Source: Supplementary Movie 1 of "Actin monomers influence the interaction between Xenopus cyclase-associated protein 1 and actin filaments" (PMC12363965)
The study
The authors use high-speed atomic force microscopy (HS-AFM) on purified proteins to examine how Xenopus cyclase-associated protein 1 (XCAP1), with or without bound actin monomers, interacts with actin filaments (F-actin).

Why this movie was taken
It shows the actin-free form of XCAP1, purified from Xenopus laevis oocytes and stripped of actin monomers with ATP. Rabbit skeletal muscle actin filaments lie on a mica-supported lipid bilayer in buffer with 0.2 mM ATP; XCAP1 was injected during imaging (20–100 nM final). No cells and no fluorescent labels are present. Colour reports height: dark is low, brighter is higher (printed Z range 0–12 nm). Arrowheads, where present, were added by the authors to mark XCAP1. A title card comes first, then a single panel with a clock in seconds at top left. Scanned area 300 × 150 nm (200 × 50 pixels), 0.2 s per frame; the last frame reads 5.6 s. Filament polarity is not known.

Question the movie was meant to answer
Does actin-free XCAP1 interact with actin filaments, and if so, where and for how long?

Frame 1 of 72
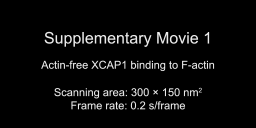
Cyclase-associated protein (CAP) is a multidomain oligomer that helps recycle actin; the native oocyte complex holds four XCAP1 and four actin molecules [PMC8113726]. In work on other CAPs, its N-terminal helical folded domains touch filament sides for under a second and aid severing by cofilin, and they also act on the pointed end. Its C-terminal WH2 and CARP domains bind ADP-actin monomers and promote their exchange of ADP for ATP. When no actin monomers are present, those same C-terminal domains can speed subunit loss from the barbed end [PMC10692737]. Here ATP has stripped the actin off XCAP1, leaving its monomer-binding domains empty, so filament sides and both kinds of end are plausible targets.

The partner is a two-stranded helical actin filament whose crossovers recur about every 36 nm, so 300 nm could span roughly eight half-turns. With no cofilin listed, the experiment asks what XCAP1 does alone: whether it touches the filament side or an end, and how long it stays. Bound XCAP1 should appear as extra height on or beside the filament, but visits much shorter than 0.2 s could be missed.

This frame is only the title card, so neither protein is visible yet. Its wording, "binding to F-actin", announces an interaction but does not show its site or duration.

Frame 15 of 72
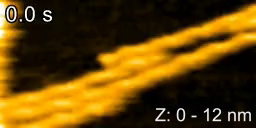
At the clock's zero, the actin filaments lie closely side by side on the lipid bilayer, probably drawn together by adsorption to the membrane, since no crosslinker is listed. Their elongated high points recur every few tens of nanometres, as expected where the two strands of the actin helix cross, so the filaments appear well preserved. One filament stops mid-field, and another seems to end on the opposite side of the group. The scene therefore offers XCAP1 both long filament sides and free ends. With polarity unknown, neither end can be called barbed or pointed.

No XCAP1 can be identified with confidence yet. The slightly raised tip of the mid-field end could be a bound protein, but it is about as high as the crossovers and could equally be bare terminal actin. The tall material at the left edge is unidentified. This frame is thus the baseline: binding should appear as new height beyond the helical pattern, persisting over successive scans.

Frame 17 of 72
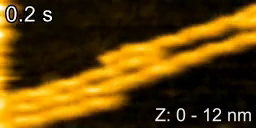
No XCAP1 binding can be identified over this 0.2 s step; the actin filaments keep their helical crossovers and their arrangement. The lower filament's end is now clearer, separated from its neighbour by a narrow groove that was blurred before. This supports the earlier reading of a second free end, facing the opposite way from the first. The terminal segment is probably held loosely on the lipid bilayer and fluctuates sideways, so one scan smears it and the next resolves it. Its still-fuzzy tip fits that idea, although scan noise could contribute.

The other end stays in place with a similar raised tip, so it shows no clear growth or shortening, though losing one subunit (about 2.7 nm) would be hard to resolve here. One crossover in the middle filament looks slightly taller. A briefly bound XCAP1 is possible, but the rise is small, sits on the helical pattern and appears in only one scan, so ordinary height variation is as likely.

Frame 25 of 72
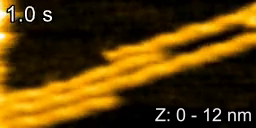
XCAP1 makes its first identifiable contact with F-actin and leaves within a fraction of a second. A tall feature, marked by the authors, appears at 0.4 s on the upper filament or on the actin flanking it, far from both free ends described earlier. It remains at 0.6 s, slightly farther along, and is gone by 0.8 s. Seen in two scans, the visit lasted roughly 0.2–0.6 s, suggesting a weak contact with a fast off-rate. The small shift could be sliding, reorientation or quick rebinding.

The site looks like a filament side, but the actin is broader there even before binding and remains so afterward. Another filament may therefore end beside it, so end binding is not excluded. Which XCAP1 domain makes the contact is unresolved; an emptied WH2 or CARP domain is only a guess. A faint rise near the same edge at 1.0 s is unmarked and too weak to call rebinding.

The filament keeps its continuity after XCAP1 departs, so this visit caused no visible severing. The lower filament's tip draws back by about 8 nm at 0.6 s and stays there through 1.0 s, more than 100 nm from the visit. A loosely held tip bending is likelier than loss of about three subunits, but three scans cannot separate the two.

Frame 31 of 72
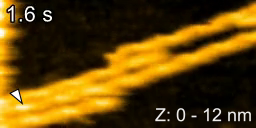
XCAP1 makes a second marked contact with F-actin at 1.6 s, on a different filament from the first. The new height sits on the long middle filament, within the packed group and far from either visible free end, so it is better evidence for side binding than the earlier visit. It was only an ordinary crossover at 1.4 s, so XCAP1 landed within about one scan; its dwell time is not yet known. Crossovers across the group have also looked taller since 1.2 s, probably from changed imaging conditions, so the authors' mark carries some weight here.

Two unmarked rises may be further XCAP1 visits. The broad actin used by the first visit is raised again at 1.2 s and back to its usual height at 1.4 s. At 1.4 s, material briefly bridges the fork where a filament seems to end beside the upper one, and it is gone at 1.6 s; a moving filament tip would explain that as well.

The lower filament's terminal segment again lies closer to its neighbour, and its tip has returned most of the way to its early position, which favours loose anchoring over subunit loss for the earlier retreat. No filament breaks.

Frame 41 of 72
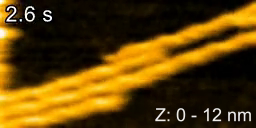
XCAP1 leaves the middle filament within one scan and contacts F-actin at a third site, again only briefly. The second visit is gone by 1.8 s, so it lasted under about 0.4 s. In that same scan the authors mark new height on the lower filament's terminal segment, and by 2.0 s only the ordinary crossover remains. The two sites lie nearly 100 nm apart, so a different molecule or rebinding from solution is likelier than sliding along actin, though single molecules cannot be tracked here.

This third contact sits on a crossover roughly 25 nm, several subunits, behind the free end. That favours side binding close to an end over capping of the tip itself, although XCAP1 is large and flexible enough that this is not certain.

The broad actin near the field edge also rises at 1.8 s, at the place of the first visit, and stays weaker but raised at 2.0 s. It is unmarked and clearly lower than the first visit, so it is a candidate return of XCAP1 rather than a counted one. No further visit is identifiable from 2.2 through 2.6 s.

The lower end holds its position and the mid-field tip only fluctuates, so these contacts produce no visible severing or shortening. Fast release suggests weak binding without cofilin.

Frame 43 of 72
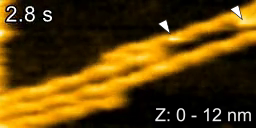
XCAP1 now occupies two places on F-actin in the same scan, after none could be identified at 2.6 s. One marked contact lies on the upper filament just beyond the fork where a neighbouring filament seems to end. The other lies on the gap-facing side of that filament, where the actin broadens near the field edge, at about the place of the first visit. They are almost 90 nm apart, so two molecules are likelier than one spanning both, although very fast rebinding cannot be ruled out.

The filament appears to continue past the first site, which favours side binding; the nearby fork and the broad actin at the second site keep hidden ends possible. The first feature is only a line or two of the scan tall, so XCAP1 may have moved or left within milliseconds, or only a small part of it may have been exposed to the tip. The second is lower than the first visit there, so its identification relies more on the authors' mark. Dwell times are not yet known.

The mid-field end changes outline without clear shortening, and no filament breaks.

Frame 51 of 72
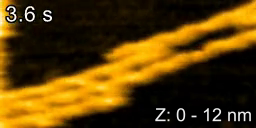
Both XCAP1 contacts end by the next scan, leaving F-actin without a marked visitor from 3.0 through 3.6 s. Since neither was present at 2.6 s, each lasted under about 0.4 s, so all of the marked visits so far have been subsecond. XCAP1 has been marked in only five of 19 scans, so the filaments stay mostly bare. At 20–100 nM this fits weak binding with a fast off-rate, although slow arrival, missed visits or displacement by the tip could contribute.

At 3.2 s one crossover beside the mid-field end becomes as tall as the two contacts marked at 2.8 s, then falls back by 3.4 s. It is unmarked, and other crossovers look taller in the same scan, so a missed XCAP1 visit and an ordinary crossover are both possible. High spots near the lower filament's end from 3.2 s are weaker and resemble crossovers.

The lower filament's terminal segment smears at 3.0 s, then resolves and leans back toward its neighbour, as expected for loosely held actin. Both ends return to about the same positions and the filaments stay continuous, so XCAP1's departure leaves no visible severing or shortening.

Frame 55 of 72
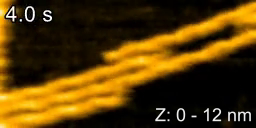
XCAP1 makes no identifiable contact at 3.8 or 4.0 s, so the actin filaments have now gone six scans, just over a second, without a marked visitor. At this low concentration such a gap fits infrequent, short-lived binding, though visits between tip passes would be missed.

The bare filaments show their packing more clearly. At 4.0 s a groove separates the upper filament from its neighbour almost to the fork, and the neighbour tapers out there. This strengthens the earlier reading of an end at the fork, so the contact just beyond it at 2.8 s was probably close to an end even if XCAP1 held the adjacent filament's side.

The high spot near the lower filament's end broadens at 3.8 s and is lower at 4.0 s. An ordinary crossover on a loosely held segment explains this, but an unmarked XCAP1 cannot be excluded. Neither of the two clearer ends visibly shortens, and no filament is severed.

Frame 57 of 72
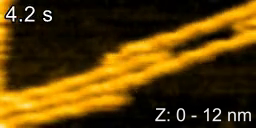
XCAP1 again makes no identifiable contact at 4.2 s, but the bare actin clarifies where some earlier visits took place. Where the actin broadens near the field edge, a separate strand now lies between the upper and lower filaments, with a groove on either side, and it stops abruptly at the gap. This strengthens the suspicion that another filament ends there. The first visit and one of the paired contacts at 2.8 s were therefore probably close to an end, so they are weaker evidence for pure side binding than the contact on the middle filament.

The mid-field end now lies closer to its neighbour and has a stepped outline, while the end at the fork looks blunter than in the last scan. Loosely held terminal segments moving on the lipid bilayer explain both better than gain or loss of subunits. A low ledge beside the long filament could be a brief XCAP1 visit, but it is unmarked and cut off along a scan line, so filament movement during the scan is as likely.

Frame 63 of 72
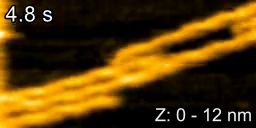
XCAP1 returns to F-actin at 4.6 s with two marked contacts, ending a 1.8 s gap between marked visits, and neither shows clearly at 4.8 s. They lie about 140 nm apart, so two molecules are likely. One sits on the outer flank of the filament group, far from any visible end, which favours side binding. It lasted under about 0.4 s, but it lies on a crossover that was nearly as tall without a mark at 2.2 s, so it is only moderate evidence.

The other lies at the fork, where XCAP1 could hold the long filament's side or its neighbour's end. A weaker high spot is already there at 4.4 s, and a thin streak remains at 4.8 s, so this visit may have been slightly longer or have included rebinding. Crossovers and background also look taller at 4.6 s, so height alone is weak evidence.

By 4.8 s the lower and mid-field ends have both drawn back by roughly 10 nm. They face opposite ways, so drift cannot explain both. Bending or smearing of loose tips is likeliest; losing a few subunits is possible, but neither retreat has been shown to last. No filament is severed.

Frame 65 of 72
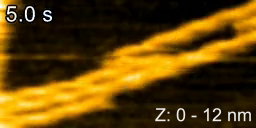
XCAP1 makes no identifiable contact at 5.0 s, and the faint streak at the fork that might have prolonged its last visit is gone. That visit therefore also fits brief binding, well under a second. A crossover on the long filament, behind the fork, has stayed unusually tall since 4.6 s. It is unmarked and lower than the last fork contact, so a crossover is likelier than a longer XCAP1 visit. Beyond the fork that filament looks broader, with a ragged ledge on its outer flank; a streak crosses the field on nearby scan lines, so scan noise or filament movement explains it at least as well as XCAP1.

The two actin ends now differ. At the mid-field end only faint, smeared material reaches back out to its former position, while the solid part of the filament still stops several nanometres short. That supports a bending tip, with subunit loss not excluded. The lower end lies roughly 10 nm farther back, its second scan in retreat, while nearby crossovers do not shift with it. Loss of a few subunits is now somewhat more plausible there, but its blurred tip still allows a loosely held, moving segment. No XCAP1 is marked at either tip, so the retreat cannot be attributed to it.

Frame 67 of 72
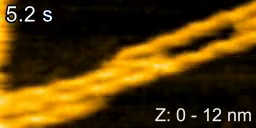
XCAP1 makes no identifiable contact at 5.2 s, leaving F-actin without a marked visitor for three scans. The long filament beyond the fork is slimmer again and most of its ragged outer ledge has gone, so whatever raised it did not stay. A new high spot at the fork lies about one helical repeat from the next crossover along the same filament. It is unmarked, so an ordinary crossover is likelier than XCAP1.

The lower filament's tip draws back about another 10 nm while nearby crossovers hold still, leaving it roughly 30 nm behind its 4.4 s position. That exceeds its earlier flicker and has built up over four scans. If it were subunit loss, about 11 subunits would have left in 0.8 s, somewhat above the 3–10 per second measured for bare ADP-actin barbed ends. It would be close to the 13 per second measured with 1 µM mouse CAP1 and no monomers [PMC10692737], but far less XCAP1 is present here and none is marked at the tip. The faint, sloping tip allows a loose or bent segment instead, or loss helped by the scanning tip.

The mid-field end has drawn in again after its faint reach outward, about 15 nm short of its usual place, so both ends are now outside their usual range.

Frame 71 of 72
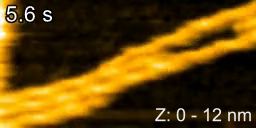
XCAP1 makes its last two marked contacts at 5.4 s, and neither clearly outlasts that scan. They lie about 180 nm apart, so two molecules are likely. One sits on the outer part of the filament group at the field edge, away from any visible end, which favours side binding, although unidentified tall material borders it and the actin beyond the edge is unseen. The other revisits the fork, where a neighbour's end remains a possible target. Actin there was already raised at 5.2 s and stays modestly raised at 5.6 s, so XCAP1 probably landed on a crossover, although a longer visit cannot be excluded.

Both actin ends finish short of where they were. The lower tip regains only about 5 nm after 5.2 s, and at 5.6 s it tapers against its neighbour, roughly 20 nm short of its usual position. The mid-field end also lies about 20 nm short, and its outline blends into its neighbour. Tips bent or drawn against neighbouring filaments would explain this, and so would loss of several subunits from each end; two scans cannot decide, and no XCAP1 is marked at either tip.

XCAP1 was thus marked in seven of 29 scans, mostly for a single scan. Actin-free XCAP1 touches F-actin briefly, sometimes apparently on its sides, without visible severing. Late shortening is possible but unproven, and the domain responsible for binding remains unknown.

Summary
CAP is a multidomain actin-recycling protein; in other work it touches filament sides and ends, acts with cofilin, recharges actin monomers and, without monomers, speeds barbed-end loss [PMC10692737]. Here XCAP1, stripped of actin, met filaments without listed cofilin. At 0 s the filaments lay packed on the lipid bilayer with intact helical crossovers and at least two visible ends. XCAP1 made nine marked contacts in seven of 29 scans: one at 0.4–0.6 s, one each at 1.6 and 1.8 s, and two each at 2.8, 4.6 and 5.4 s. In most other scans only ordinary crossovers were seen, which fits weak binding with fast release, though a few unmarked rises (1.8 and 3.2 s) were as tall as the weakest marked contacts. No filament was visibly severed. Both clearer ends fluctuated by a few nanometres until about 4.4 s, including a reversible 8 nm retreat of the lower tip at 0.6–1.0 s. They then drew back, and at 5.6 s each lay roughly 20 nm short of its usual position. Modest late shortening therefore cannot be excluded.

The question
Partly answered. Actin-free XCAP1 does appear to contact F-actin, relying on the authors' marks and height that comes and goes. Eight of nine contacts were marked in one scan, so most lasted under about 0.4 s; the first lasted roughly 0.2–0.6 s (frames 19–21). Side binding is best supported at 1.6 s (frame 31). The outer flank at 4.6 s (frame 61) and the field edge at 5.4 s (frame 69) add weaker support, because a bare crossover was nearly as tall at the first and unidentified material borders the second. The other six contacts (first visit, 1.8 s, both at 2.8 s, and the fork at 4.6 and 5.4 s) lie near known or suspected ends, so end binding could be common. Missed visits, unknown polarity and no XCAP1-free control prevent measuring affinity or end preference. In the companion movie of actin-bound XCAP1, one tall feature stayed on a filament for over a second, so longer stays can be recorded by this method.

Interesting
First, XCAP1 repeatedly visited the fork (2.8, 4.6 and 5.4 s) and the broad actin near the field edge (0.4–0.6 and 2.8 s, with an unmarked rise at 1.8 s). Hidden ends or adjoining filaments may favour binding. Confidence is low to moderate, because crossovers there can mimic height. Mapping many visits on isolated, polarity-marked filaments would test this.

Second, the last three marked scans each held two distant contacts. Independent arrivals could coincide by chance, or changed imaging conditions could make XCAP1 easier to detect. Confidence in any coupling is low. Longer recordings, scored blind with a no-XCAP1 control, would show whether pairs exceed chance.

Third, both clearer ends retreat after 4.4 s, in opposite directions and beyond their earlier flicker. Tips may bend against neighbours, or lose subunits with or without help from XCAP1 or the scanning tip. I slightly favour bending, with low confidence, because the tips look blurred and blended and part of the lower retreat reversed. No visit was marked at either retreating tip, though unseen visits are possible. Longer imaging with and without XCAP1, at varied tip force, and fluorescence depolymerization assays would separate these.

